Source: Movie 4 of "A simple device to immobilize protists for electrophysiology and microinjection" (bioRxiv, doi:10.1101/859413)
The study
The authors build a device that holds swimming cells by drawing the bath fluid down through a transparent polycarbonate filter (pore diameter 12 µm), and try it on the ciliate Paramecium tetraurelia for intracellular recording and microinjection.

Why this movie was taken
It shows the electrode insertion step on a cell held against the filter. Two glass microelectrodes filled with 1 M KCl and connected to an electrophysiology amplifier are used. The bath contains 1 mM CaCl2, 4 mM KCl and 1 mM Tris-HCl, pH 7.2. The image is transmitted light in greyscale, with no fluorescent marker; for electrophysiology the paper describes a 40x water immersion objective with DIC contrast, seen from above. It is a single view; a faint rectangle at upper right in the last frame may be an overlaid voltage plot, but this is unsure. Whether a peristaltic pump or a depressurized tank was used here is not stated. No scale bar or clock is visible in the two frames checked, and the time scale is not given.

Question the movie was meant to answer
What happens to the held cell, and to the potential measured by the electrodes, during electrode insertion?

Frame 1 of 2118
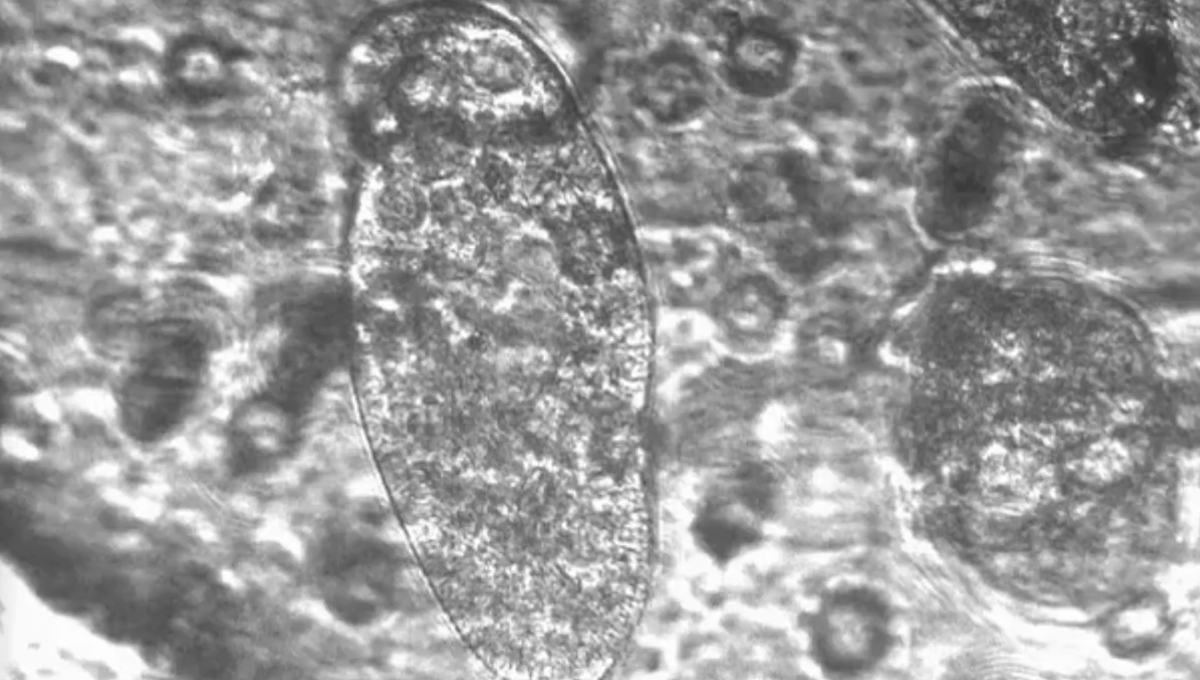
Each *Paramecium* is a single excitable cell, covered in cilia and enclosed by a pellicle, the plasma membrane backed by flattened alveolar sacs. From other work, voltage-gated calcium channels in the ciliary membrane open on depolarization, and the calcium that enters reverses the ciliary beat, so the cell backs up. Touch at the anterior depolarizes the cell, while touch at the posterior opens potassium channels and hyperpolarizes it. An advancing electrode is therefore also a mechanical stimulus, before it pierces the pellicle and reports the negative interior. The experiment asks whether a cell pinned by fluid drawn through the filter tolerates this, and what its potential does.

The central cell appears intact and lies against the filter, whose pores show as scattered rings. It keeps its elongated shape and continuous, smooth pellicle, with granular cytoplasm packed behind it, and shows no leak or bleb. One end is set off from the granular cytoplasm by a dark band and looks clearer. Inside it lies an oval body with a fine outline, about a quarter of the cell's width, probably a contractile vacuole, the organelle that collects water and expels it, although one frame cannot show a cycle. Two neighbours, one rounder and less sharply focused, also sit on the filter. No electrode tip is recognizable at the membrane, so this is probably the state before impalement. Ciliary beating, membrane potential and how firmly the cell is held cannot be judged from one frame.

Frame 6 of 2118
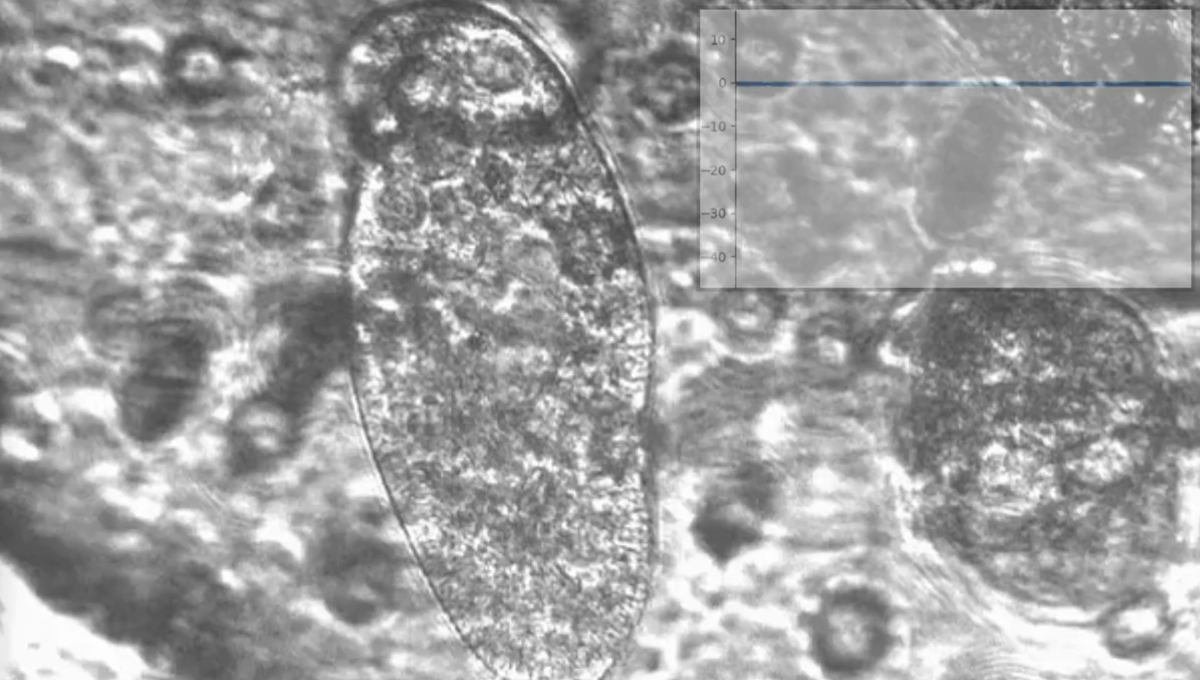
The cell is still unpierced as far as the evidence goes, and the electrodes are probably reading only the bath. A voltage plot now overlies the neighbouring cells, and its trace lies flat at zero on a scale, presumably millivolts, running from about +10 to below −40. This supports the earlier reading that impalement has not yet happened. The zero does not mean the *Paramecium* has lost its potential: in other work, cells in similar potassium-containing solutions rest a few tens of millivolts negative, because potassium leaks out through the membrane, and an electrode senses this only once its tip is inside. Only one line can be told apart, so two electrodes could overlap, or the line could be a placeholder.

The held cell keeps its outline, pellicle and clear compartment unchanged over these few frames, too short a time to judge its grip on the filter or any vacuole cycle.

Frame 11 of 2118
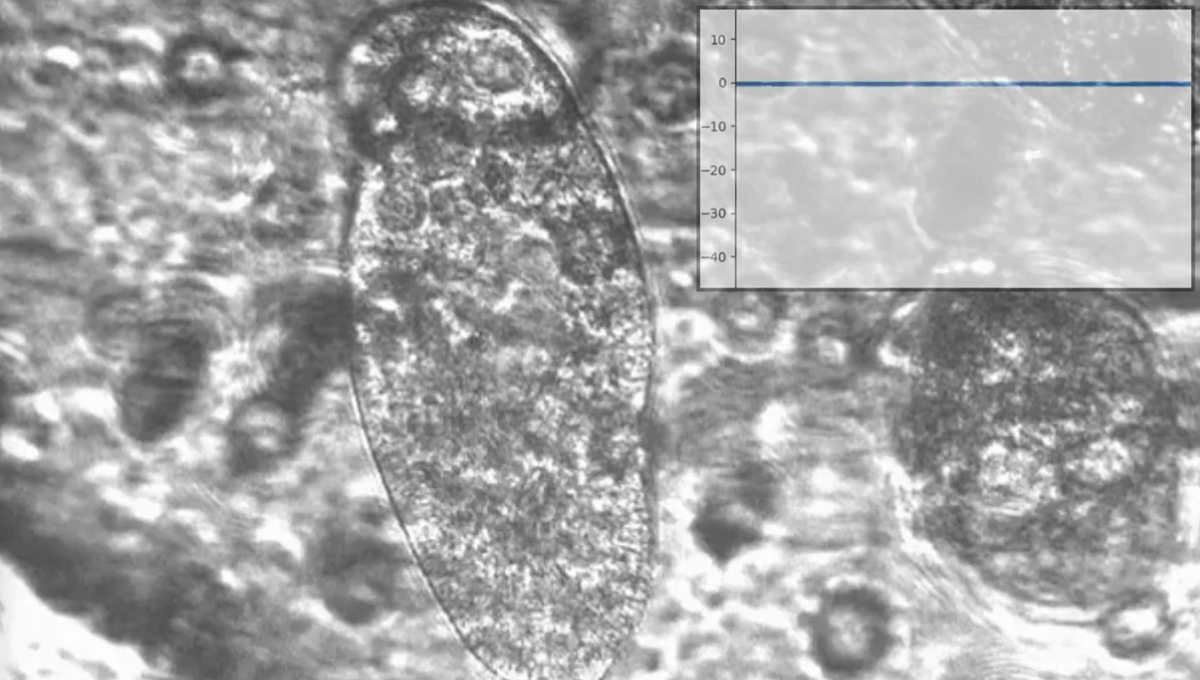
The held *Paramecium* shows no visible response over these five frames: its pellicle, its packed granular cytoplasm and the clearer region at one end with its oval vacuole all keep their shape and their place relative to the filter pores. From other work, a free cell swims at about 0.5 to 1 mm per second [PMC9946239], so if the frames run at ordinary video rate, this stillness would mean the downward flow is holding the cell against its ciliary thrust. The time scale is unknown, so that remains a guess, but fine texture keeps changing between frames, so the stillness is not simply a frozen picture.

The only clear change is the plot becoming more opaque, which says nothing about the cell. Its line still lies at zero. No electrode tip or dent in the pellicle is recognizable, so the cell is still probably unimpaled.

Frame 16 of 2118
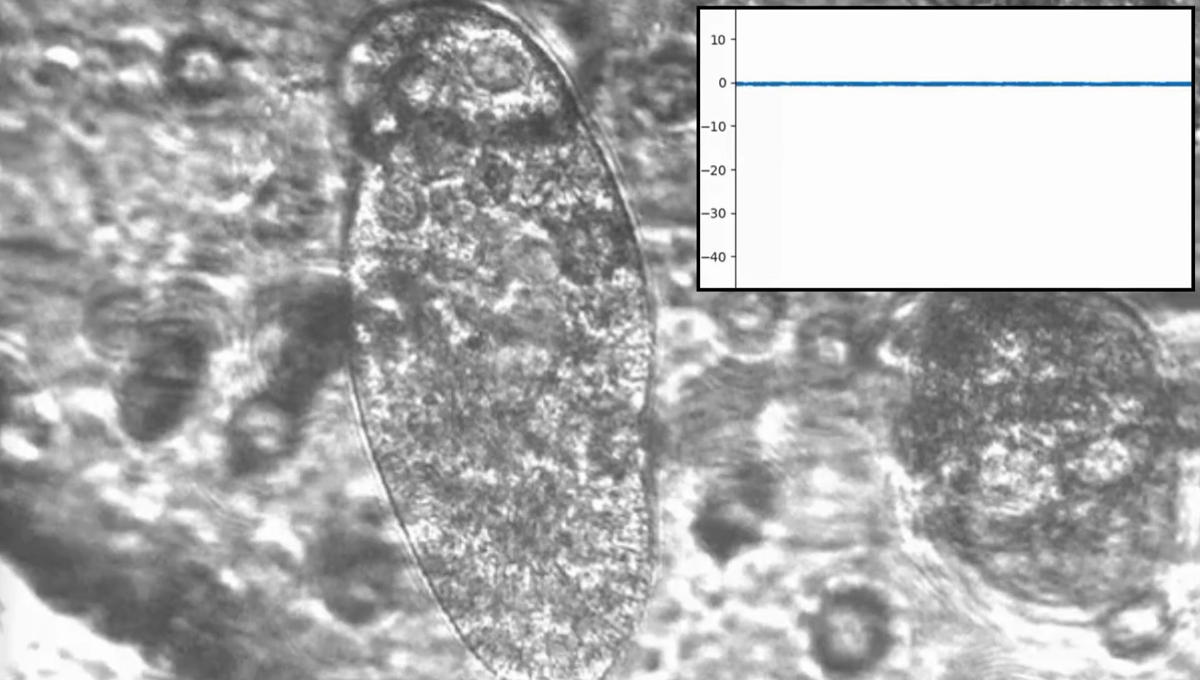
The held *Paramecium* is still at rest on the filter and probably not yet pierced. Its pellicle shows no dent, bleb or leak, its outline keeps its place relative to the pores, and no electrode tip is recognizable against it. The granules and small vesicles in its cytoplasm flicker in brightness but hold their positions, so no internal streaming can be seen over so few frames.

The voltage line stays at zero and carries a fine ripple, as expected of a real recording with small electrical noise. The tip is then probably outside in the bath, where the potential is set to zero as the reference. The cell's own negative potential would remain hidden behind its intact membrane. Nothing here indicates a mechanical response to an approaching electrode.

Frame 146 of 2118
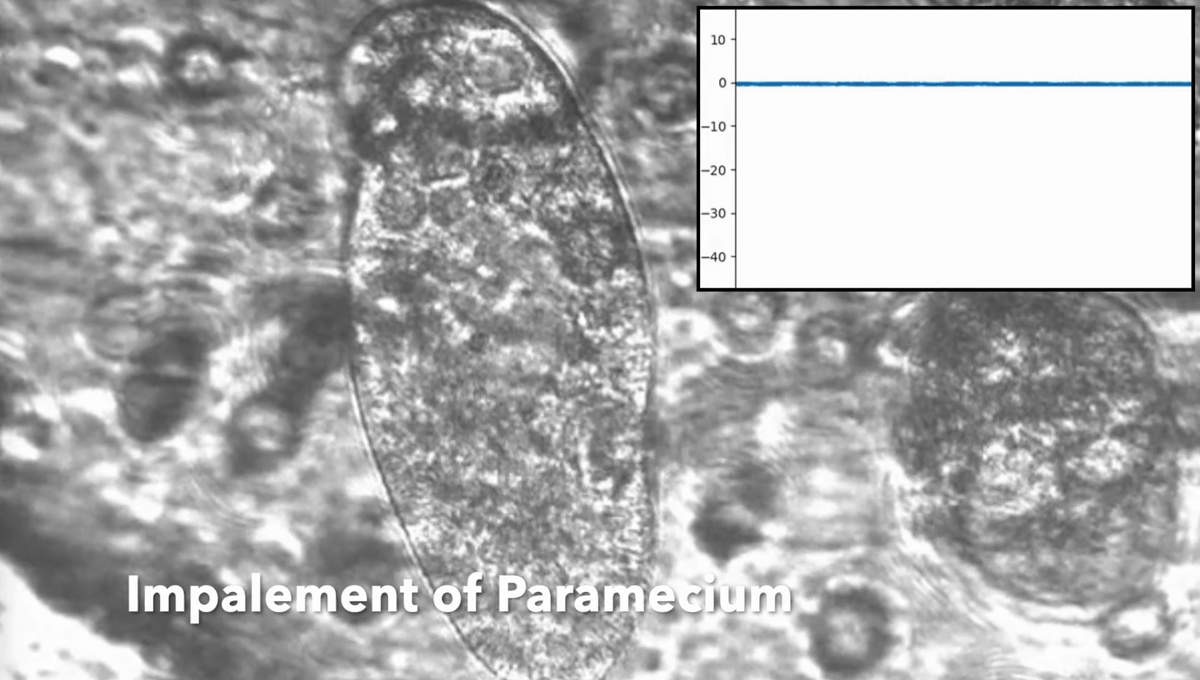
The held *Paramecium* stays pinned and probably unpierced, and its cytoplasm is almost still. Over these 130 frames the round vesicles and the bright rod behind the clear end keep their places, and the granules shift by well under one percent of the cell's width. Small changes in their contrast fit slight movement in depth. A free *Paramecium* circulates its food vacuoles by cyclosis, so this stillness suggests that the hold may slow or stop it. In *P. bursaria*, pressing the cell flat arrests streaming while the contractile vacuole keeps working [PMC2131778]. The unknown time scale leaves slow streaming possible.

The oval body in the clear end keeps its outline and becomes slightly rounder, which would fit a contractile vacuole filling, though no emptying is seen. A second, fainter round body with a bright centre begins to stand out against one flank farther back, and the pellicle beside it eases outward by about one percent of the cell's width. It could be the cell's other contractile vacuole, since *Paramecium* commonly has two. The voltage stays at zero and the pellicle is undented, so no membrane potential has yet been picked up.

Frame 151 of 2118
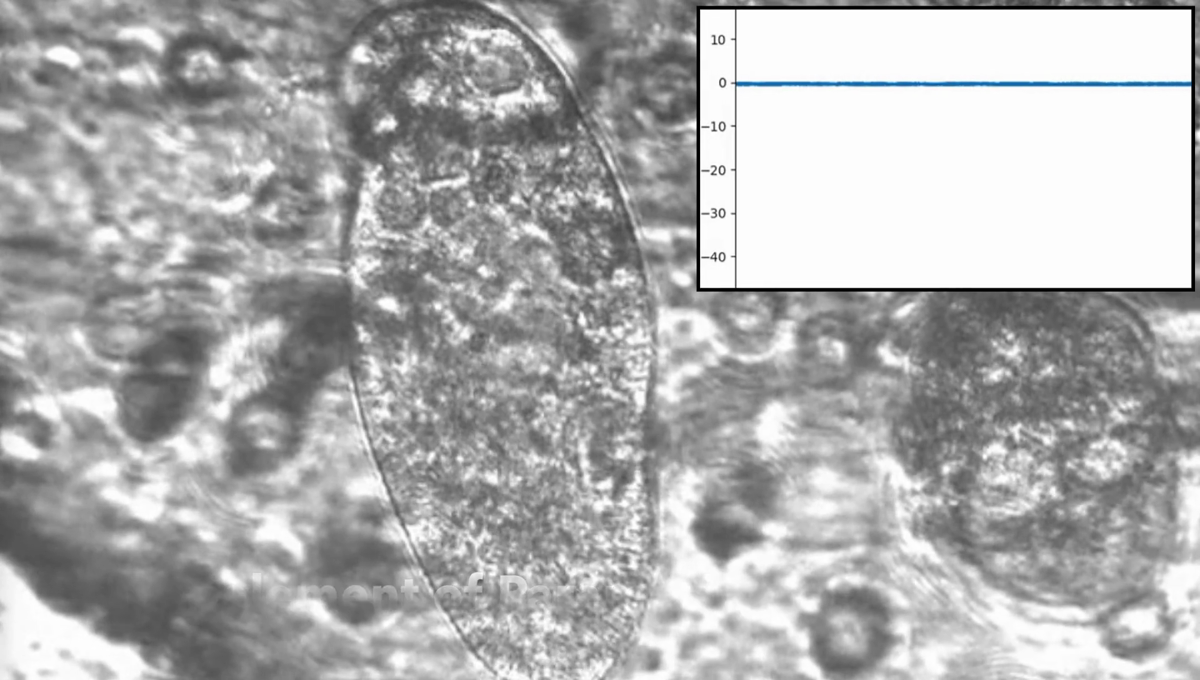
The held *Paramecium* did not visibly change over these five frames, and it is still probably unpierced. Its pellicle runs smooth and undented along both flanks, and the round vesicles and bright rod behind the clear end sit where they were, as they did over the much longer interval before. The hold on the cell therefore remains steady, and no internal transport can be seen.

The voltage stays at zero with no step or spike, so no electrode has yet reported the cell's interior. A flat trace from an electrode outside the membrane cannot tell us whether the cell is electrically quiet, because an action potential confined behind the intact membrane would hardly register in the bath.

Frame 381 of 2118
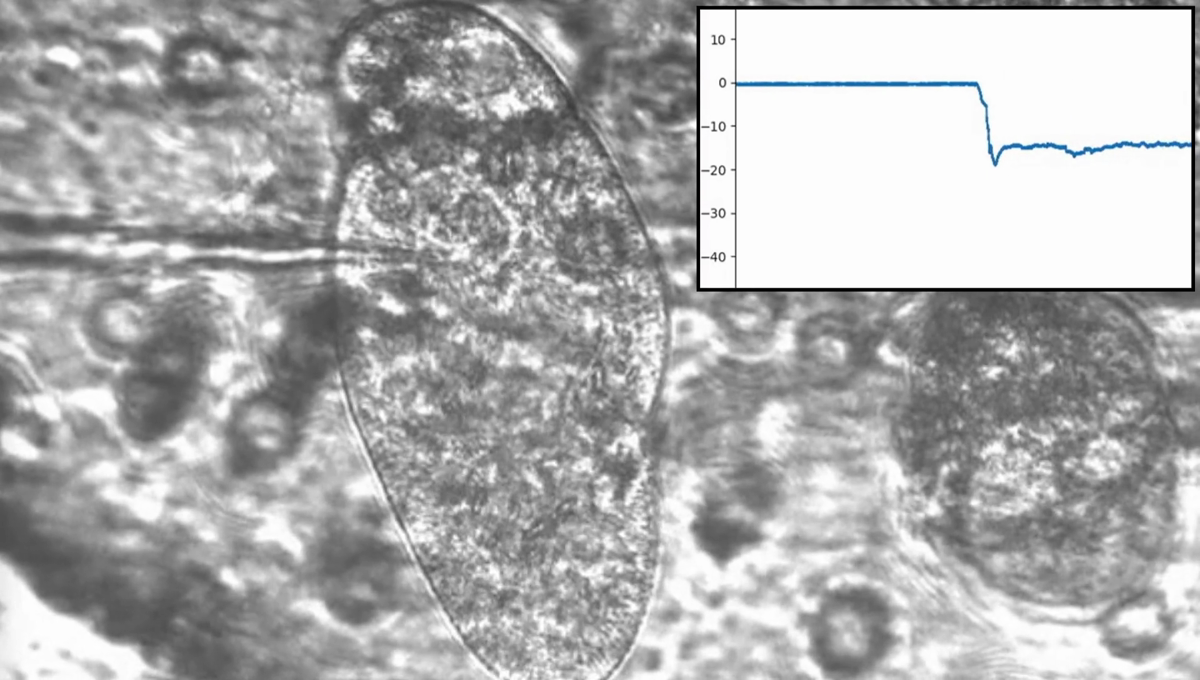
The *Paramecium* has been impaled, and the electrode now reports its negative interior. A tapered glass electrode crosses one flank behind the clear end, and at the same moment (about frames 217 to 233) the potential falls from zero in two quick steps to about −19 mV, then settles near −14 to −15 mV with one small dip. The brief shoulder near −5 mV could be partial entry through the pellicle before a clean breach. The rebound probably reflects current leaking around the puncture; a mechanically evoked hyperpolarization that decays is another possibility. In the same bath composition other cells rested at −24.5 ± 10.6 mV [PMC9946239], so this level is shallow but within their spread.

Both flanks jump outward as the tip enters, broadening the body by roughly a tenth near the puncture, which fits the electrode pressing it flatter. The body then eases back a little without leaking or leaving the filter. No depolarizing spike shows on the trace.

A round body against the opposite flank, clearest just after entry, shrinks and is lost within about twenty to thirty frames, roughly a hundred frames after the puncture. This could be a contractile vacuole discharging, so water expulsion may continue in the wounded cell. The vacuole in the clear end shifts with the pellicle but persists.

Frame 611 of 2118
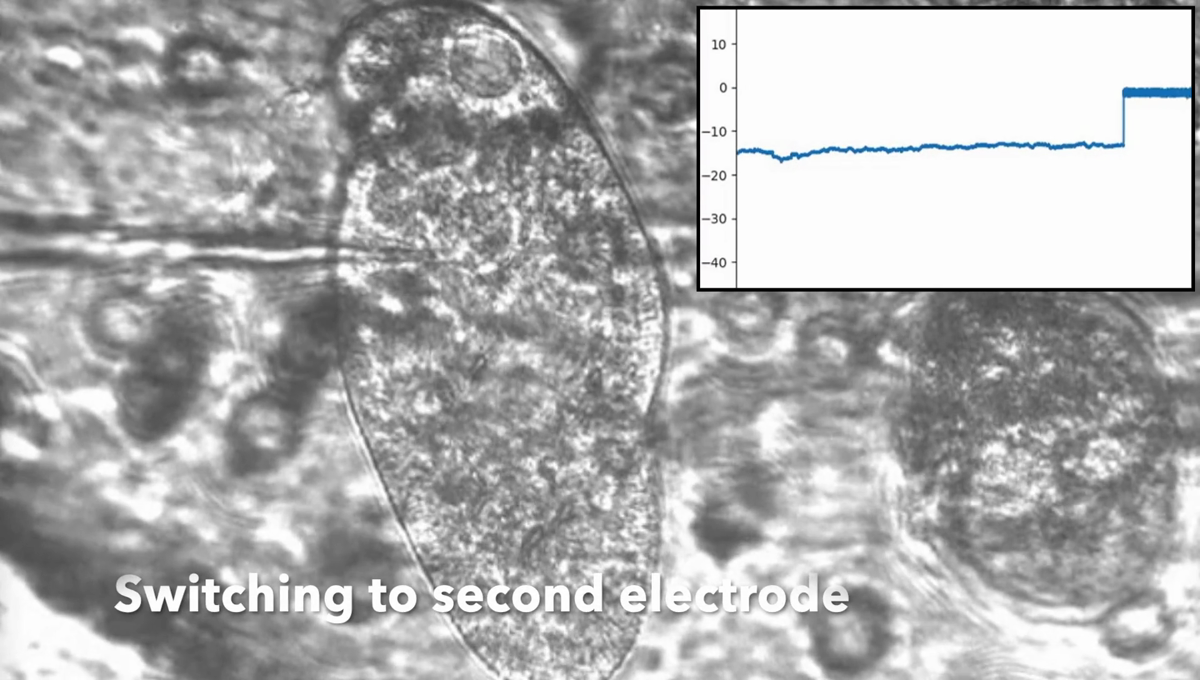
The *Paramecium* itself probably did not depolarize at the end of this interval: the abrupt jump from about −13 mV to near −1 mV is the recording moving to the second electrode, as the caption says. That electrode is presumably still in the bath, since it reads close to zero, and its thicker trace shows a noisier recording. The cell's potential is therefore hidden again, although the first electrode remains in its flank.

Before the switch, the reading crept from about −15 to −13 mV without a spike. This could be leak around the puncture or electrode drift; the membrane shows no sign of resealing to a more negative level.

The round body in the clear end enlarges slowly, from an oval to a nearly round, sharp-edged vacuole. This supports a contractile vacuole filling with water in this dilute bath, although no emptying is seen here. The body also sways very slightly about once every 43 frames. In the same paper's voltage-recording movie such swaying occurs only while the peristaltic pump runs, so a pulsing pump probably still holds the cell here.

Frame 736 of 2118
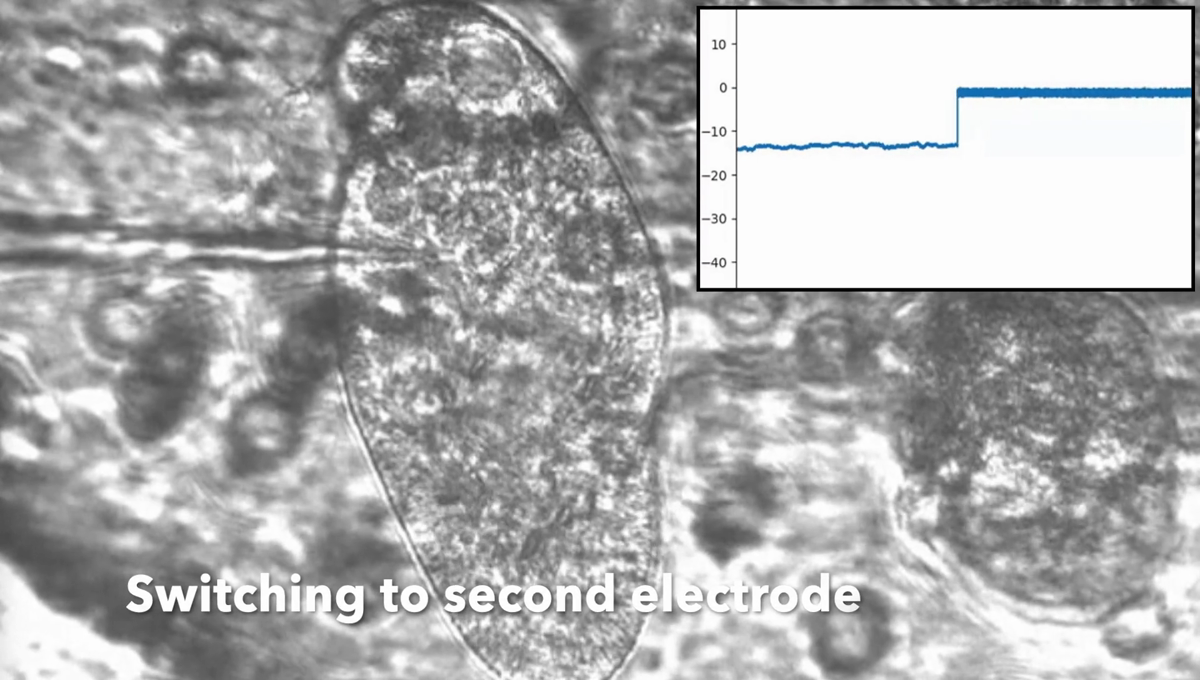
The *Paramecium* is still pierced by only one electrode, and the second is probably being brought toward its opposite flank. A blurred, streaked band between the held cell and its neighbour shifts gradually along that flank, as expected of a glass shaft above the focal plane. Its trace stays flat near −1 mV, so the tip is presumably still in the bath. The pellicle facing it shows no new dent, and any electrical response to the approach would be missed, because this electrode does not sense the interior and the first is no longer displayed.

Several round bodies around the first electrode's tip gain contrast but hardly move, so they give no sign of streaming. The vacuole in the clear end keeps its sharp outline and full round shape, as expected of a contractile vacuole still collecting water; its growth is now too small to be sure of. The cell stays pinned, without swelling or leaking.

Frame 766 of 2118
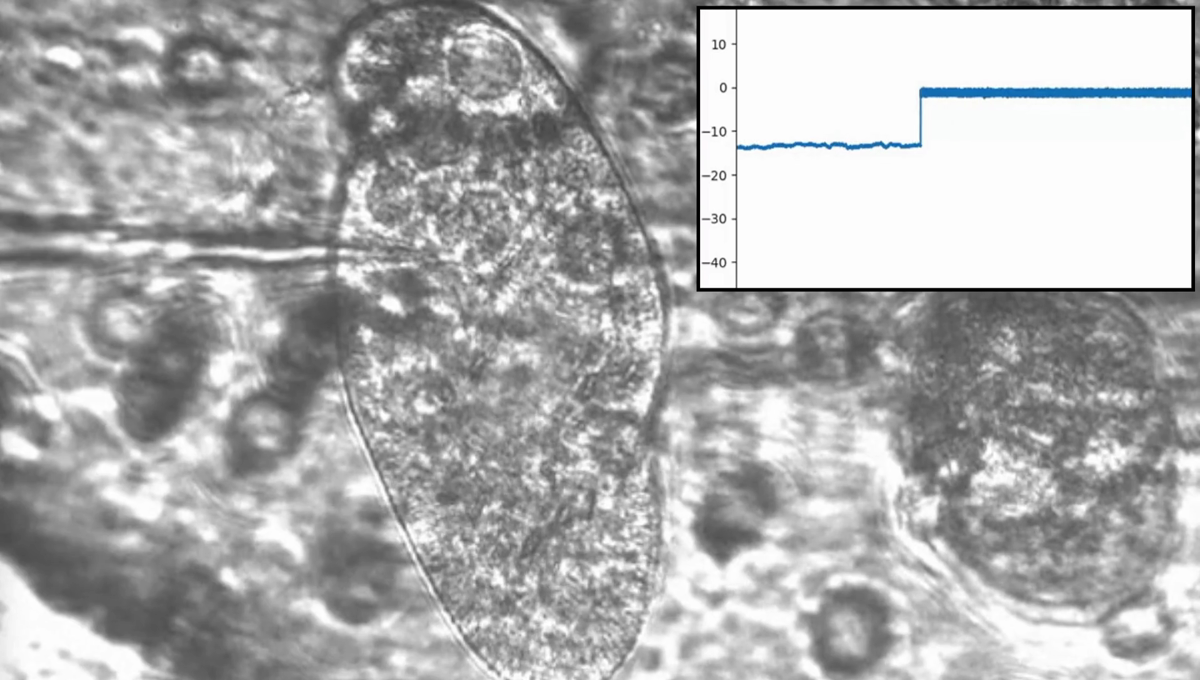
The *Paramecium* stays quiet and pinned on the filter with the first electrode in its flank, and the second has not yet entered. The displayed trace holds near −1 mV without a step, and the pellicle on the opposite flank is undented. Faint horizontal streaks now cross the neighbouring cell more distinctly, in line with the out-of-focus band beside it, probably because the second electrode's shaft is still being positioned above both cells.

The vacuole in the clear end stays round and sharply outlined at the same size, with no collapse. That is what a nearly full contractile vacuole would look like between discharges, but this interval alone adds little evidence.

The vesicles near the first electrode barely move and the wounded flank shows no bleb or leak, so the puncture appears mechanically stable. Its electrical state cannot be read while the first electrode is not displayed.

